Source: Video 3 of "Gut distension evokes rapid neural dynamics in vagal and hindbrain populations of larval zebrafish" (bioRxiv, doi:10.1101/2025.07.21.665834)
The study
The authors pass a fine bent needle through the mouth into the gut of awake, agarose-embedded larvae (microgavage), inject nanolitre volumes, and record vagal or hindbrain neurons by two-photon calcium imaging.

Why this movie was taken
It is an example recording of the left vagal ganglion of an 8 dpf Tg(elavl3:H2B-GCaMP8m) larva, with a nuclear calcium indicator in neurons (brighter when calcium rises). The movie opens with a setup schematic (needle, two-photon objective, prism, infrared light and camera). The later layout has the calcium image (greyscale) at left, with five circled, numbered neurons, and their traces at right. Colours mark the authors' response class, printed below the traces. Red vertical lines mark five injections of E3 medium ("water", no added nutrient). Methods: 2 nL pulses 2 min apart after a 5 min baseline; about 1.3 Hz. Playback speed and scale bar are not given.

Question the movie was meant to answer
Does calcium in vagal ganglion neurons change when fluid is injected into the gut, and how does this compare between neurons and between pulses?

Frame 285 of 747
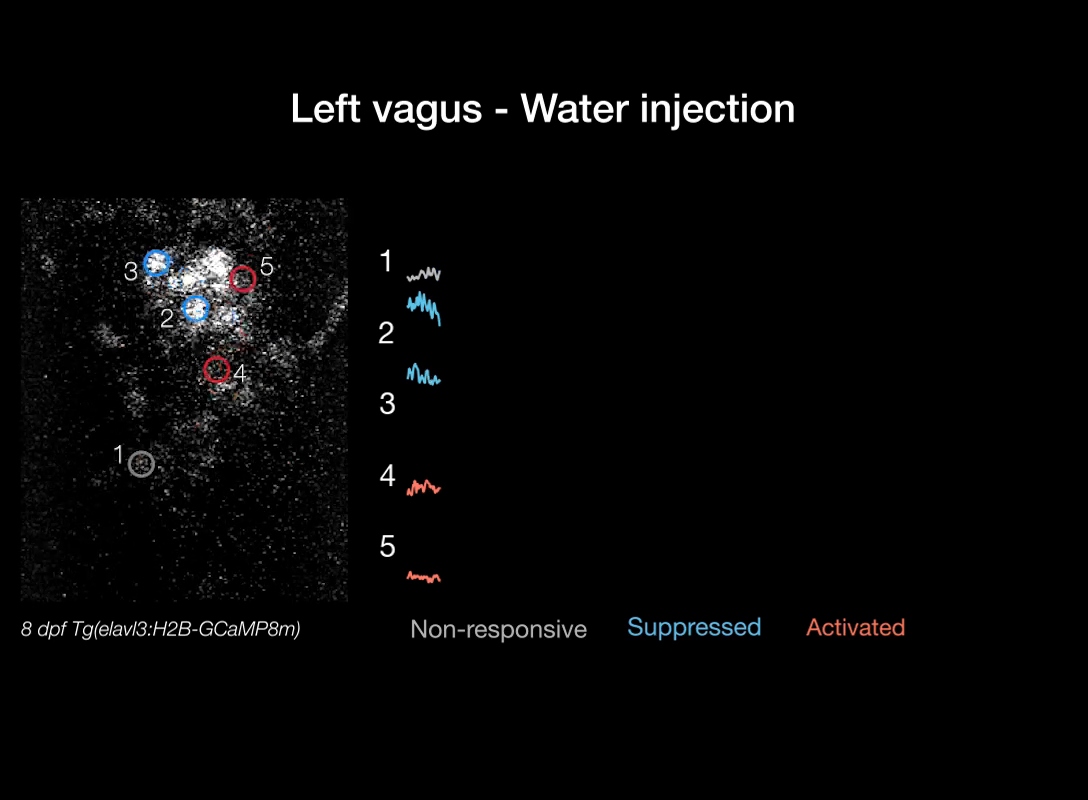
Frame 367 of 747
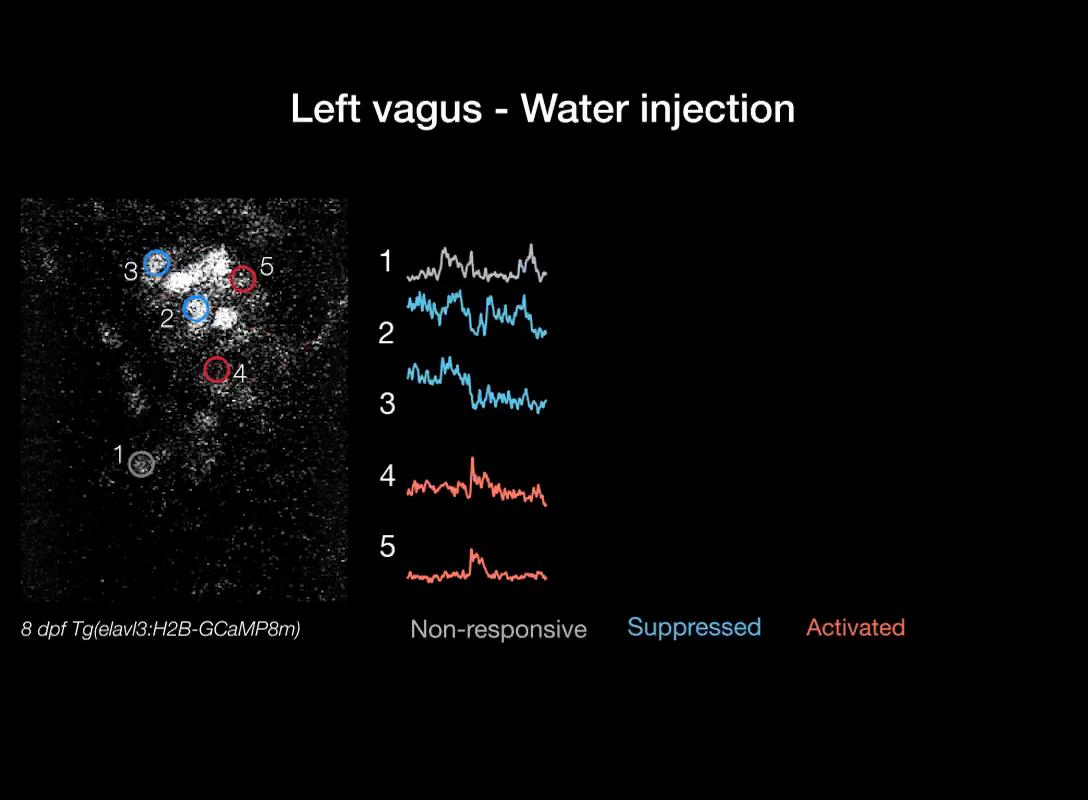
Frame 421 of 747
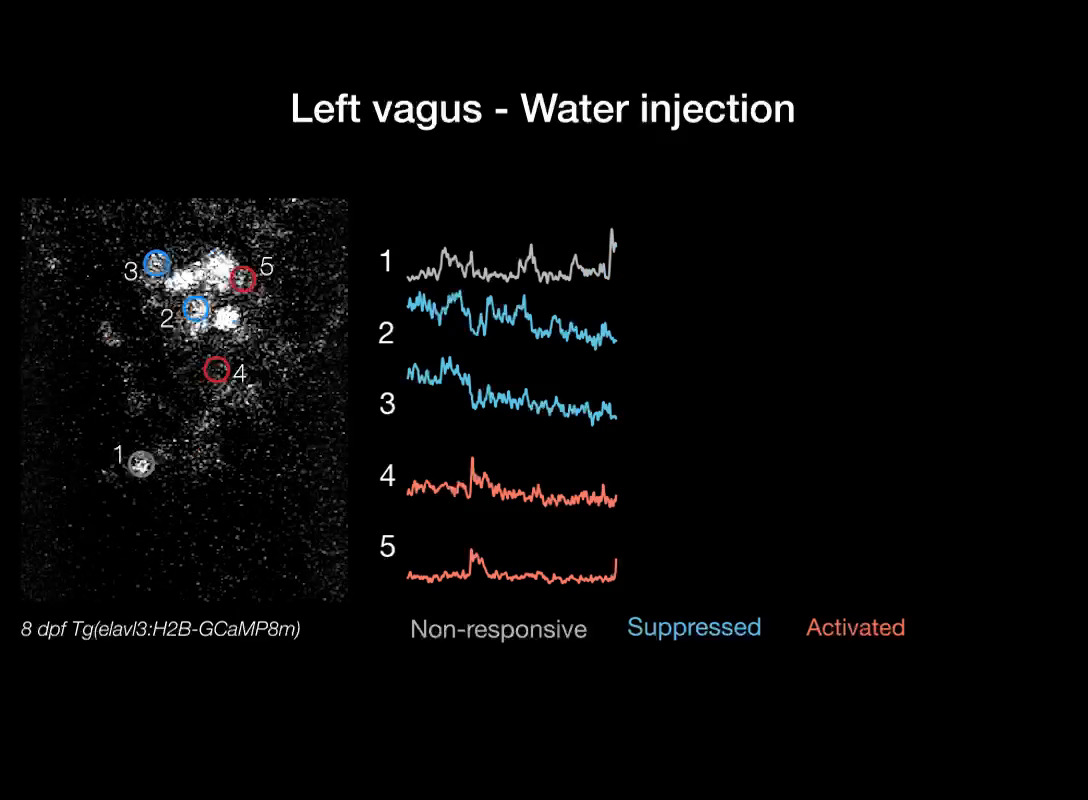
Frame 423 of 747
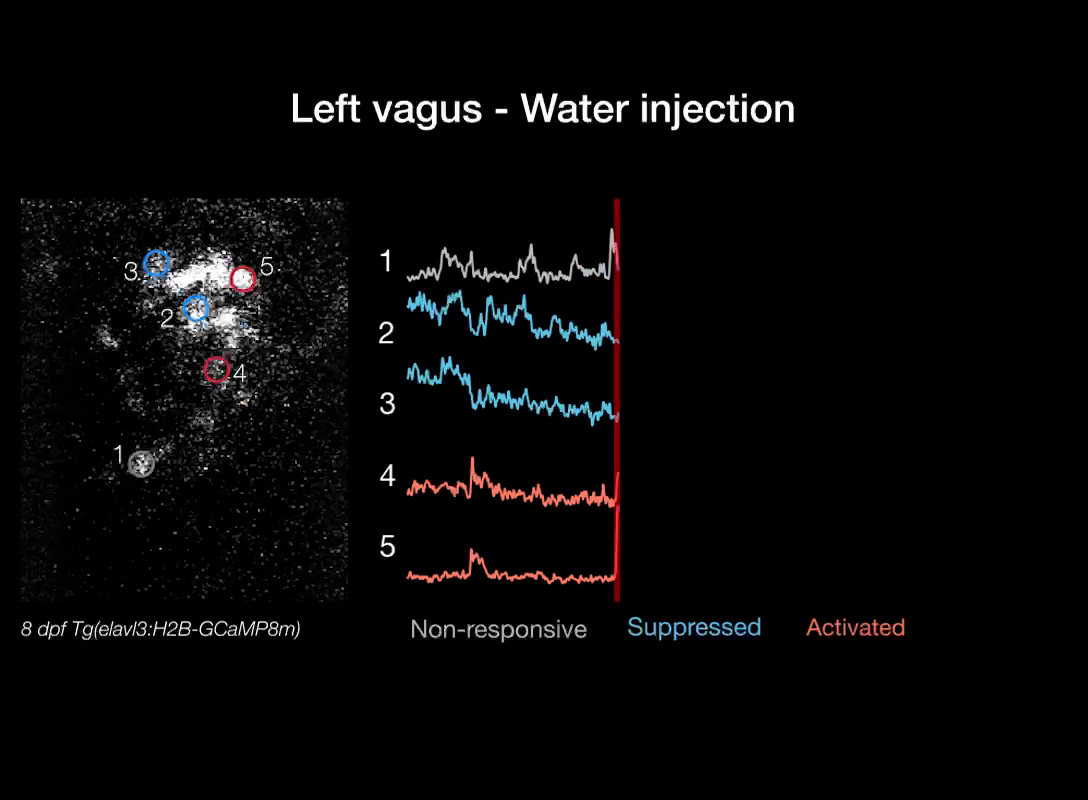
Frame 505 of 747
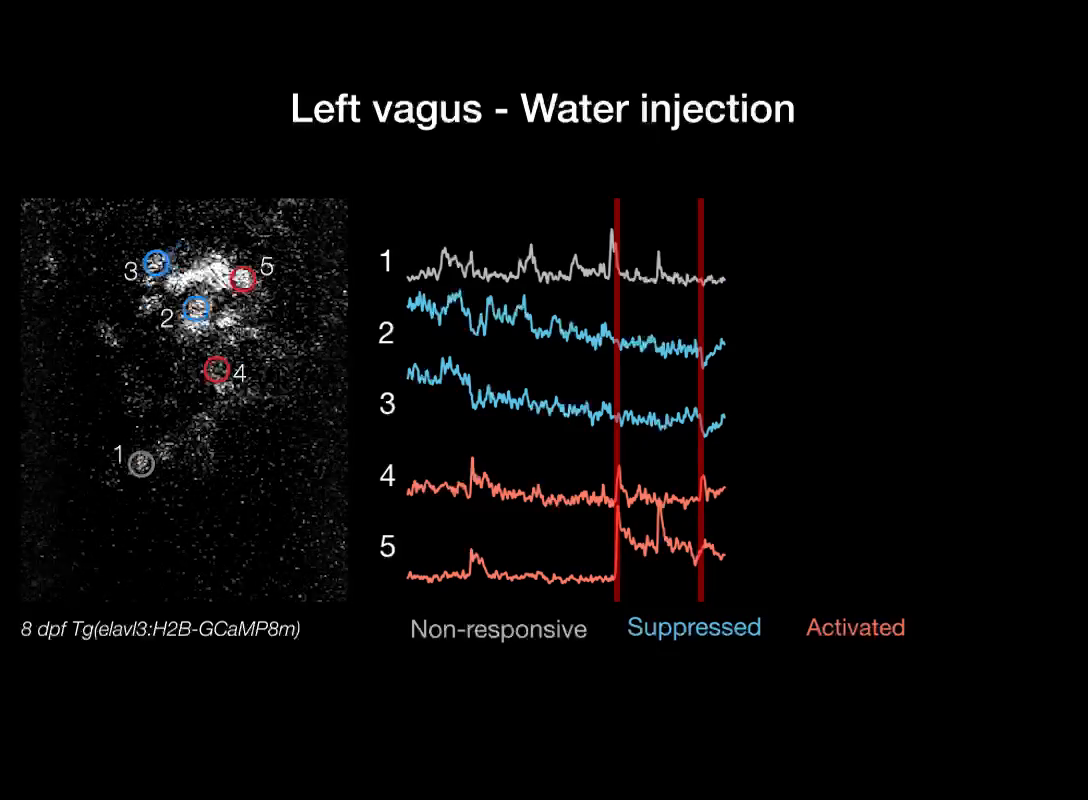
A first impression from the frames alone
A neuron stays bright for minutes after a spontaneous event, goes dim at the first gut injection, and later reactivates only briefly. Seen: this nucleus is moderate at frame 304, bright by 322 (the unmarked event about 1.5 min into recording), and still bright in every sampled frame through 421. It is clearly dimmer by 433, just after the first E3 pulse. It is bright again at 525 (the between-pulse event near 8 min) but dim again by 543. A comparable event therefore left it on for over 3 min before any injection, but for only about half a minute afterwards. Established: a brief nuclear GCaMP transient would normally decay over seconds to tens of seconds, so minutes of signal suggest continued firing. Inference: the ending may hold a sustained state (gut tone, a held contraction or needle contact) that fluid arrival terminates. If so, this is a strong 'suppressed' cell that is not among the circled examples, and its response depends on the state of the gut or neuron.

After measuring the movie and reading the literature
Minutes-long neuron activity ends near first gut injection
In one larval zebrafish, 1 of 57 neurons stayed active for over three minutes and went quiet around the first injection of fluid into the gut, but its signal had begun falling from a last peak seconds earlier, so the movie cannot show that the injection switched it off.

The movie cannot show that the injection switched this cell off: the needed tests (raw 1.3 Hz trace, sham pulses, injections during other active bouts, behaviour recording) could not be run, and the timing test that could be run was undecided.

What is seen is one nucleus of 57 in one fish. During an unmarked event about 200 s before the first injection, the nucleus beside neuron 2 jumps from about 186 to 305 display units (clipping corrected). It then sits at 236-248 for over three minutes without decaying. After the injection it settles near 172, its level before the event. A second event at 191 s lifts it to 285, and it is back at 163 by 213 s. Image motion is too small to explain this and neuron 2 does not share it. Continued firing is an inference from the cell's own 13 s decay.

The stills missed a further peak 19 to 15 s before the injection. The values then run 308, 305, 289, 254, 240, 259 before the fluid and 227, 205 after. A step fit starts the fall at -7 s (-14 to +2 s). With the cell's own decay, a bout ending 10 s before the pulse and one ending at it fit equally well. The cell does not go below its baseline, shows no clear drop at pulses 2, 4 or 5, and its other bout ended with no pulse. Across all nuclei, 8 of 17 large falls lie within 15 s of a pulse against 23% expected, but one is misassigned and several share cells. I favour a self-ending bout at about 55% and an injection effect at about 40%.

The hindbrain movie gives 0 of 549 nuclei at pulse 1. At pulse 2, nine selected nuclei show a small extra drop within 4 s, but sham times yield as many detections.

The paper already plots raised states that end at a pulse: Figure 3B, Figures S5C and S9C, and a Figure 5J cluster of 'decreased baseline activity after first injection'. It does not discuss this cell or state dependence. Identity is unsettled: Figure 2D draws the vagal ganglion below the bright dorsal group, and the S5 legend says lateral-line neurons could not be reliably separated. Those fire spontaneously and are inhibited during swimming.

This is best read as a single example of a known response type with unresolved timing. The useful test is to time the fall in raw traces over all cells that were active before a pulse, against sham times.

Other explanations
1. Injection ends the bout (about 40%). FOR: 240-259 just before 0, then 227 and 205 within 7 s; fits as well; falls are modestly enriched near pulses (7-8 of 17); the paper reports suppressed neurons and a class whose baseline drops after the first injection. AGAINST: one switch in one cell; onset -14 to +2 s; a cell outside the dense group shows falls as large as X's at 440 s, away from any pulse, as well as near pulse 4.
2. Identity: lateral-line rather than gut neuron, inhibited during movement (about 25-30% for identity, compatible with either timing). FOR: Figure 2D outlines the vagal ganglion below the dense bright dorsal group; Figure S5 legend says the two ganglia could not be reliably separated; such afferents fire spontaneously and are inhibited during swims. AGAINST: no behaviour record; swims are brief. Untested.
3. Needle handling or gut contraction just before the pulse (part of the 55%). FOR: neuron 1 spikes a few seconds before pulse 1 (plot). AGAINST: no image displacement. Untested.
4. Focus shift, bleaching, neighbour bleed, saturation: under 5% for the fall at pulse 1. Bleaching may explain the later slow fall (162 to 134 and lower), and late centroid drift makes the late values less certain.

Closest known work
Nearest: the source preprint (10.1101/2025.07.21.665834, opened). Same preparation; plots suppressed neurons with raised pre-pulse activity and a class with lower baseline after the first injection. Left as new: only a description of one cell with a bout of about 200 s and the timing of its end.
PMC9452305 (opened passages): mouse brainstem neurons whose gut-stretch responses are suppressed by stretch of another organ; central, paired stimuli, no spontaneous bout.
PMC7728401 (opened passages): ongoing activity biases single-trial calcium estimates, including zebrafish tectum; same caveat, other system.
PMC8530527 (opened passages): zebrafish lateral-line afferents fire spontaneously and drop to about 50% during swims; possible identity of X, no gut stimulus.
PMC6947483, PMC7612129: seen only in search results.

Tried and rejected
Digitising the plotted traces to calibrate pixel values failed (wrong row ranges); not used. Whole-field registration showed jumps of about 0.4 px at events, but lower cells alone shift at most 0.2 px. Plateau detector at 16 times in the main movie: X only at -15 to +30 s, one other nucleus at 180 s, away from a pulse. Sham-time test of all large falls: 8 of 17 near pulses, modest and not independent; the >50 unit falls come from only 2 nuclei. My earlier statement that cells outside the dense group do not dim is withdrawn: their mean does not, but one lower nucleus falls by 16. The Video 4 plateau count at pulse 2 is not specific, as sham times give as many. Video 4 tip-tracking failed for early frames, so its time axis uses the pulse lines and last frame. Raw dF/F was not available.

